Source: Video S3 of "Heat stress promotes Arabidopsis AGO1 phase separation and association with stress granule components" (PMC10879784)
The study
The authors use confocal imaging of root tip cells of stable Arabidopsis lines carrying fluorescent fusion proteins to ask how heat stress affects where AGO1 is found, and how AGO1 relates to other cytoplasmic bodies.

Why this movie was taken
It is a reference movie of two membrane-less RNA-protein bodies, without AGO1. The line expresses DCP1-YFP, a P-body marker, and tagRFP-PAB2 (also written tRFP-PABP2), a stress-granule marker. The colours are not stated; green is presumably DCP1-YFP and magenta tagRFP-PAB2. Root tip cells are filmed under heat stress (37°C in this study, usually 30 min before imaging; the exact duration for this movie is not stated). A companion movie shows non-stressed cells. Single panel, single confocal slice, 6 time points 10 s apart (about 50 s); each time point is probably repeated over several video frames. No clock is printed. Scale bar 10 µm.

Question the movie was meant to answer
Under heat stress, how are the two markers distributed relative to each other, and how much, if at all, do their foci move?

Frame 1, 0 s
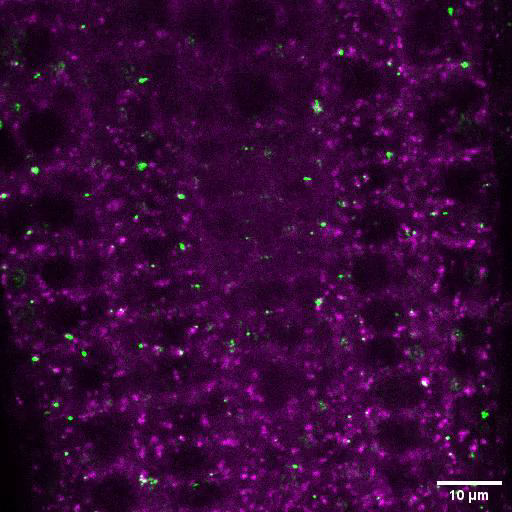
These root tip cells are small and densely cytoplasmic, and each messenger RNA in them can be translated, stored or destroyed. PAB2 binds poly(A) tails and normally spreads through the cytosol with translating mRNA. When heat blocks translation initiation, stalled mRNAs and their proteins are known to condense into stress granules. DCP1, a decapping cofactor, marks P-bodies, which contain decay machinery and exist even without stress. Both bodies lack membranes, so they can exchange contents, touch or stay separate. The movie asks which of these they do under heat, and whether they travel.

The cells already look heat-stressed: tagRFP-PAB2 (taking the presumed channel assignment) is gathered into several hundred small cytoplasmic foci over a diffuse pool, so condensation is probably incomplete. In the companion film of what appear to be unheated cells, PAB2 is almost entirely diffuse. Large rounded areas, probably nuclei or vacuoles, are largely free of foci. DCP1-YFP forms fewer, sharper foci, mostly 0.4–0.9 µm. Roughly half have a PAB2 granule centred within about 0.7 µm, close enough to touch or overlap, about three times the chance rate; the rest stand apart. This suggests two distinct bodies that often associate. True mixing is harder to judge, because some PAB2-channel signal on small P-bodies is probably spillover. Faint, hazy DCP1-channel patches may be out-of-focus bodies or autofluorescence. Mobility cannot be judged yet.

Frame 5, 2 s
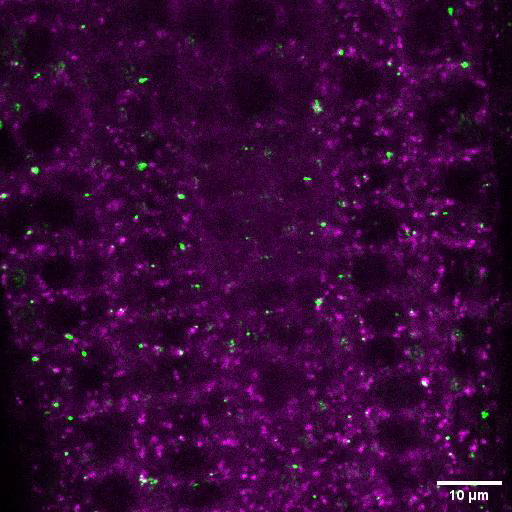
The P-bodies and stress granules show no change here, but this cannot be taken as evidence that they are anchored. Every DCP1-YFP and tagRFP-PAB2 focus keeps its position and shape, and even the fine grain of the diffuse PAB2 signal repeats, so this is one 10 s time point held over several video frames. Their mobility, and whether touching bodies stay together, remain open until the next real exposure.

The still view does add that condensation differs between regions. Cells in the upper middle of the root tip hold PAB2 mostly as a diffuse pool, with about a third to a half as many granules per area as the flanks, while cells in the lower part of the field are granule-rich. The diffuse PAB2 signal in the inner cells is about as strong as in the flanks, so less cytoplasm or a uniformly weaker signal would not explain the difference. The inner cells may have condensed less PAB2, although scattering deeper in the tissue could still blur small granules into haze.

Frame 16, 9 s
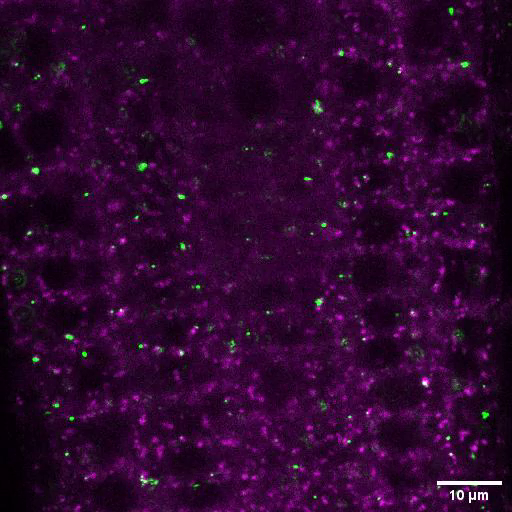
The P-bodies and stress granules now prove to be nearly stationary. The fine grain of the diffuse PAB2 signal has changed, so this is a new exposure, about 10 s after the first, yet nearly every DCP1-YFP focus sits within about 0.2 µm of its old place. Much of that offset is shared across the tissue, which points to root drift; relative to it, the typical P-body has moved less than 0.1 µm. Most PAB2 granules also keep their arrangement. Bodies this small, diffusing freely in watery cytosol, would wander several micrometres in that time, so they are probably caged by crowded cytoplasm or tethered to cytoskeleton or ER. In other plant cells P-bodies travel along actin with myosin XI (PMC12983270); no such runs are evident here. In the companion film of what appear to be unheated cells, only about two thirds of P-bodies still have a counterpart within 0.3 µm after 10 s, against about 95% here, so the stillness is not simply how root tip P-bodies always behave.

Several touching or overlapping DCP1–PAB2 pairs persist, but where nearly everything is immobile, neighbours stay together without any adhesion. A few small foci change shape or relative brightness, perhaps by local jiggling or slipping through focus. PAB2 looks dimmer overall, more likely from bleaching than from granules dissolving.

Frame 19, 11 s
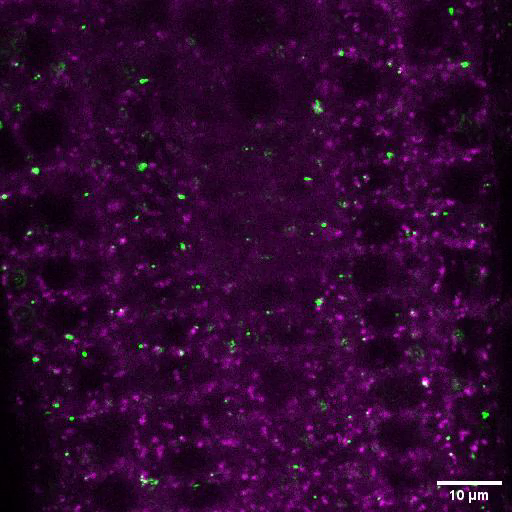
The P-bodies and stress granules show no change over this interval. Every DCP1-YFP and tagRFP-PAB2 focus, along with the grain of the diffuse PAB2 pool, repeats, so this is the second time point held, and it adds nothing about mobility.

The contacts do deserve a more careful reading. Several DCP1 bodies have a PAB2 granule at their edge, while other foci carry both signals almost on top of each other. Side-by-side contact with separate signals suggests that the two condensates keep different compositions where they meet, as reported for heat-treated Arabidopsis root cells, where the two bodies lie adjacent rather than one inside the other (PMC13284301). The overlapping foci could be mixed bodies, two bodies stacked within the optical slice, or P-bodies whose bright signal spills into the PAB2 channel. A pair moving together relative to its surroundings would be better evidence of adhesion, and a partner leaving would be evidence against it.

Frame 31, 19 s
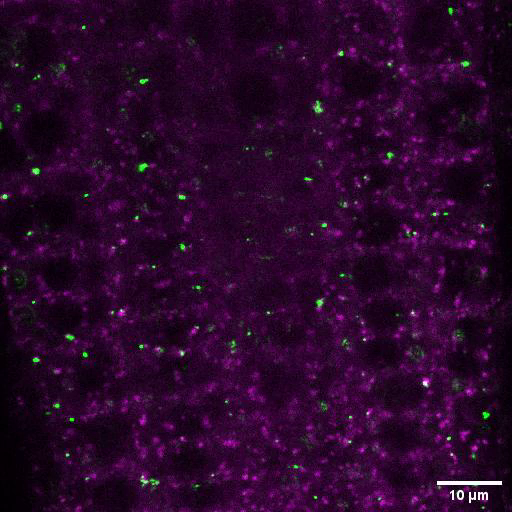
Most P-bodies and stress granules stay confined in the third exposure, about 20 s after the first, but one contact visibly breaks. In the upper part of the right flank, a bright DCP1-YFP body that had been lying against a PAB2-rich body shifts about 1 µm away from it within 10 s and falls to roughly a third of its brightness, while the PAB2-rich partner stays in place. The P-body probably slipped free and also moved partly out of the slice; a different body coming into view is less likely but possible. For this pair, contact was therefore not lasting adhesion, and the cage can be escaped.

Elsewhere, most DCP1 foci and recognisable PAB2 granules sit within about 0.2 µm of their previous places, much of it shared drift. Relative to neighbours, displacement does not build up as free diffusion would require, so caging or tethering remains the likelier explanation for the majority.

The irregular DCP1 cluster near the lower edge neither rounds up nor merges visibly, so it may be several restrained bodies rather than one fluid droplet, though 20 s is short. PAB2 dims again, in granules and the diffuse pool alike, while DCP1 foci largely hold their brightness. Dissolving granules should feed the diffuse pool, so tagRFP bleaching fits better.

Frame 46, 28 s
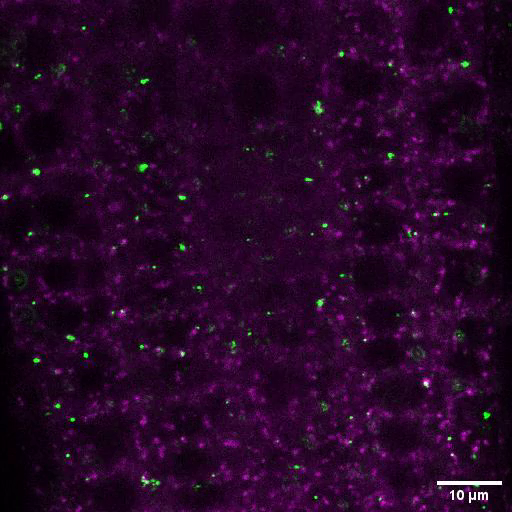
The P-bodies and stress granules mostly stay confined through the fourth exposure, about 30 s in. Most DCP1-YFP and PAB2 foci again shift by no more than about 0.2 µm, largely together, so caging or tethering still fits better than free diffusion. The DCP1 body that left its PAB2-rich partner in the right flank remains about 1.2 µm from it, dim, and has not redocked. I see no clear fusion.

Where the two bodies touch, their contents remain unevenly arranged. The brightest double-labelled body, in the right flank, keeps its PAB2 signal offset about 0.2 µm toward its upper side, while a weaker pair left of the root's midline keeps PAB2 about 0.5 µm to one side of DCP1, across the root axis. The different directions argue against a simple offset between channels, favouring neighbouring condensates that do not visibly blend over 30 s. Adhesion remains unproven.

Several hazy DCP1 patches show concentric rings, probably diffraction from P-bodies above or below the slice rather than hollow condensates. This makes diffuse autofluorescence less likely for those patches, and their small changes are better explained by focus drift than by remodelling.

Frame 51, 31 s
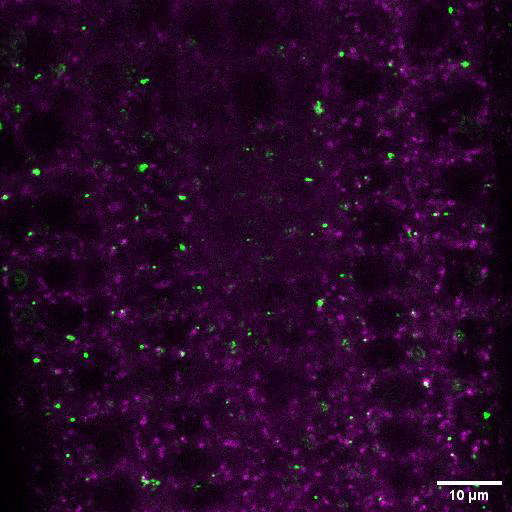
The P-bodies and stress granules show no change here. Every DCP1-YFP and PAB2 focus repeats, as does the grain of the diffuse PAB2 pool, so this is almost certainly the fourth time point held, and it adds nothing on mobility or adhesion.

The still view does bear on whether the two bodies depend on each other. In the inner cells, where PAB2 is mostly diffuse, several DCP1 foci stand with no distinct PAB2 granule beside them, and at least one is compact and bright. P-bodies therefore seem able to persist without a neighbouring stress granule, as expected if they form around decay machinery rather than stalled, PAB2-bound mRNA, although a partner could lie outside the slice. That sharp DCP1 focus also makes optical loss a less complete explanation for the scarcity of PAB2 granules there, but does not exclude it: other DCP1 foci nearby are faint, and the two fluorophores may be detected unequally.

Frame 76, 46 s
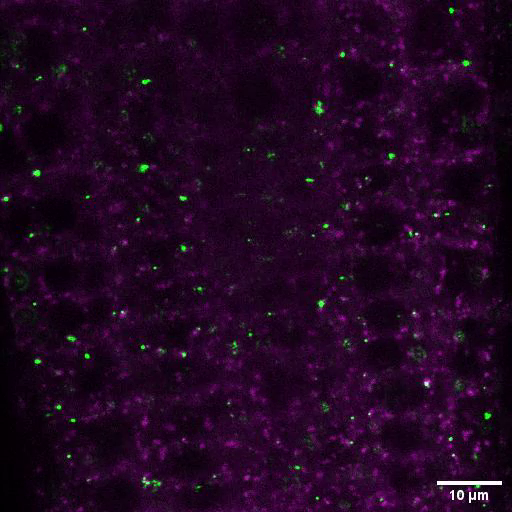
The P-bodies and stress granules remain confined in what is the sixth and last exposure, about 50 s after the first and about 20 s after the one seen before. Most recognisable foci have shifted by roughly 0.1–0.4 µm over those 20 s, and neighbours largely shift together, as in slight root drift; that so little builds up strengthens the case for caging or tethering, though not for either one. One small DCP1-YFP focus right of the root's centre moves about 0.4 µm in a different direction from nearby bodies, most of it in the last 10 s, which could be a short excursion within its cage. The DCP1 body that parted from its PAB2-rich partner in the right flank is now, if it is the same body, a faint spot about 2 µm away, probably leaving the slice. I see no fusion, and the beaded DCP1 cluster near the lower edge still has not rounded up.

PAB2 dims again in granules and diffuse pool alike, still pointing to bleaching rather than release, and some double-labelled foci now look more DCP1-dominated for that reason. The brightest double-labelled body nevertheless keeps its PAB2-rich upper side, with the same offset from DCP1 as before, so those two condensates have not visibly blended over the whole film.

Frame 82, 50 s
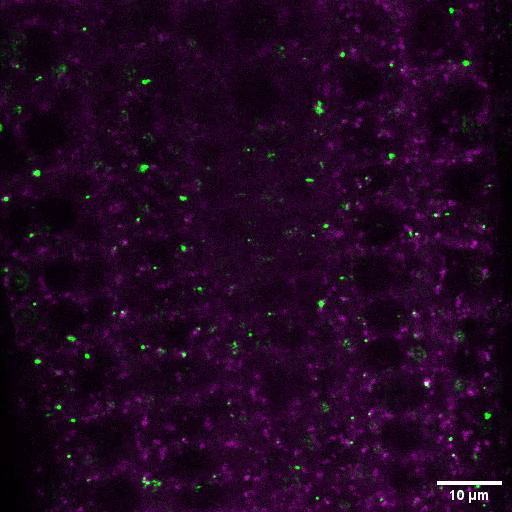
The P-bodies and stress granules do not change here: every DCP1-YFP and PAB2 focus, and the grain of the diffuse PAB2 pool, repeats, so this is the sixth time point held.

Separation does not simply reflect a shortage of stress granules. In the left flank, where PAB2 granules are common, several of the brightest DCP1 bodies carry little visible PAB2, while a smaller double-labelled body lies about 1–1.5 µm from a DCP1-only focus. Across the field, roughly four in ten P-bodies still have a PAB2 granule within about 0.7 µm, more than twice the chance rate even after bleaching. Under heat, then, the two condensates seem to keep separate identities but lie next to each other more often than random placement predicts. Something may bring or hold them together, or they may form preferentially in the same pockets of cytoplasm; the parted pair in the right flank shows that such contacts need not last.

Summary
In these cells, PAB2 follows poly(A) mRNA. When heat blocks translation initiation, stalled mRNA and PAB2 are known to condense into stress granules, while DCP1 marks P-bodies, which contain decay machinery. At 0 s, tagRFP-PAB2 (presumed channel assignment) was already in several hundred small granules above a diffuse pool, so assembly itself was not filmed. DCP1-YFP formed fewer, sharper bodies, mostly 0.4–0.9 µm; roughly half lay close enough to a PAB2 granule to touch or overlap.

The six exposures, 10 s apart, show both bodies staying put. By the last, foci had typically shifted about 0.5 µm in total, largely together, as expected from root drift; relative to neighbours the typical P-body moved only about 0.1 µm. Crowding or tethering probably confines them. The clearest exception is a P-body in the upper right flank that shifted about 1 µm away from a PAB2-rich neighbour between 10 and 20 s, dimmed, and did not return. No clear fusion appeared. PAB2 lost nearly 40% of its brightness in granules and diffuse pool alike, while DCP1 foci lost under 10%, which fits bleaching better than granule dissolution. The remaining frames were held time points.

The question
Under heat, DCP1-YFP and tagRFP-PAB2 mark distinct bodies that are neighbours more often than chance: about half of P-bodies have a granule within 0.7 µm, against about 15% at randomly shifted positions nearby. Earlier work in heated Arabidopsis likewise found about half of P-bodies associated with stress granules early on (PMC12983270), and adjacent rather than nested bodies in root cells (PMC13284301). How many truly mix is open, since P-body signal probably spills into the PAB2 channel and this is one slice.

Both bodies barely move: about 95% of P-bodies stay within 0.3 µm over 10 s, and about 90% over 50 s, once drift is removed. In the companion film of what appear to be unheated cells, PAB2 is diffuse and P-bodies rearrange visibly, with about 60–70% still matched within 0.3 µm after 10 s and about 40% after 50 s. Granules and reduced mobility thus go with heat, but this is one root per condition, and depth, body size and cell type may differ. The cause of confinement and faster or longer movement stay open.

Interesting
1. One P-body leaves a PAB2-rich neighbour in the upper right flank, about 1 µm in 10 s, while the partner stays. Contacts may be reversible, whereas earlier work describes P-body–stress granule association as stable once made (PMC12983270). Confidence is moderate that it is one body moving, because it also dims; low that it was truly docked. Test with fast volumetric imaging and pair lifetimes.

2. PAB2 stays mostly diffuse in inner cells of the upper field, with about a third to a half the granule density of the flanks although the diffuse signal is similar. Cell types may differ in translational arrest or condensation threshold. Confidence is low to moderate, because depth could blur small granules. Test with z-stacks, a uniform cytosolic red reference, cell-type markers and heat time courses.

3. The irregular DCP1 cluster near the lower edge keeps its beaded outline from 0 to 50 s. It could be several restrained P-bodies or a gel-like condensate. Confidence is high that it did not round up, low on the cause. Test with FRAP, actin or microtubule disruption, and inert tracer particles of similar size.

4. P-bodies differ in their PAB2 neighbours: some bright ones have none, even among granules, while others keep PAB2 on one side throughout. These may be functional classes, with contact sites for mRNA transfer, or shared pockets of cytoplasm. Confidence is moderate to high that association exceeds chance, low for function. Test with super-resolution, swapped fluorophores and single-mRNA tracking.

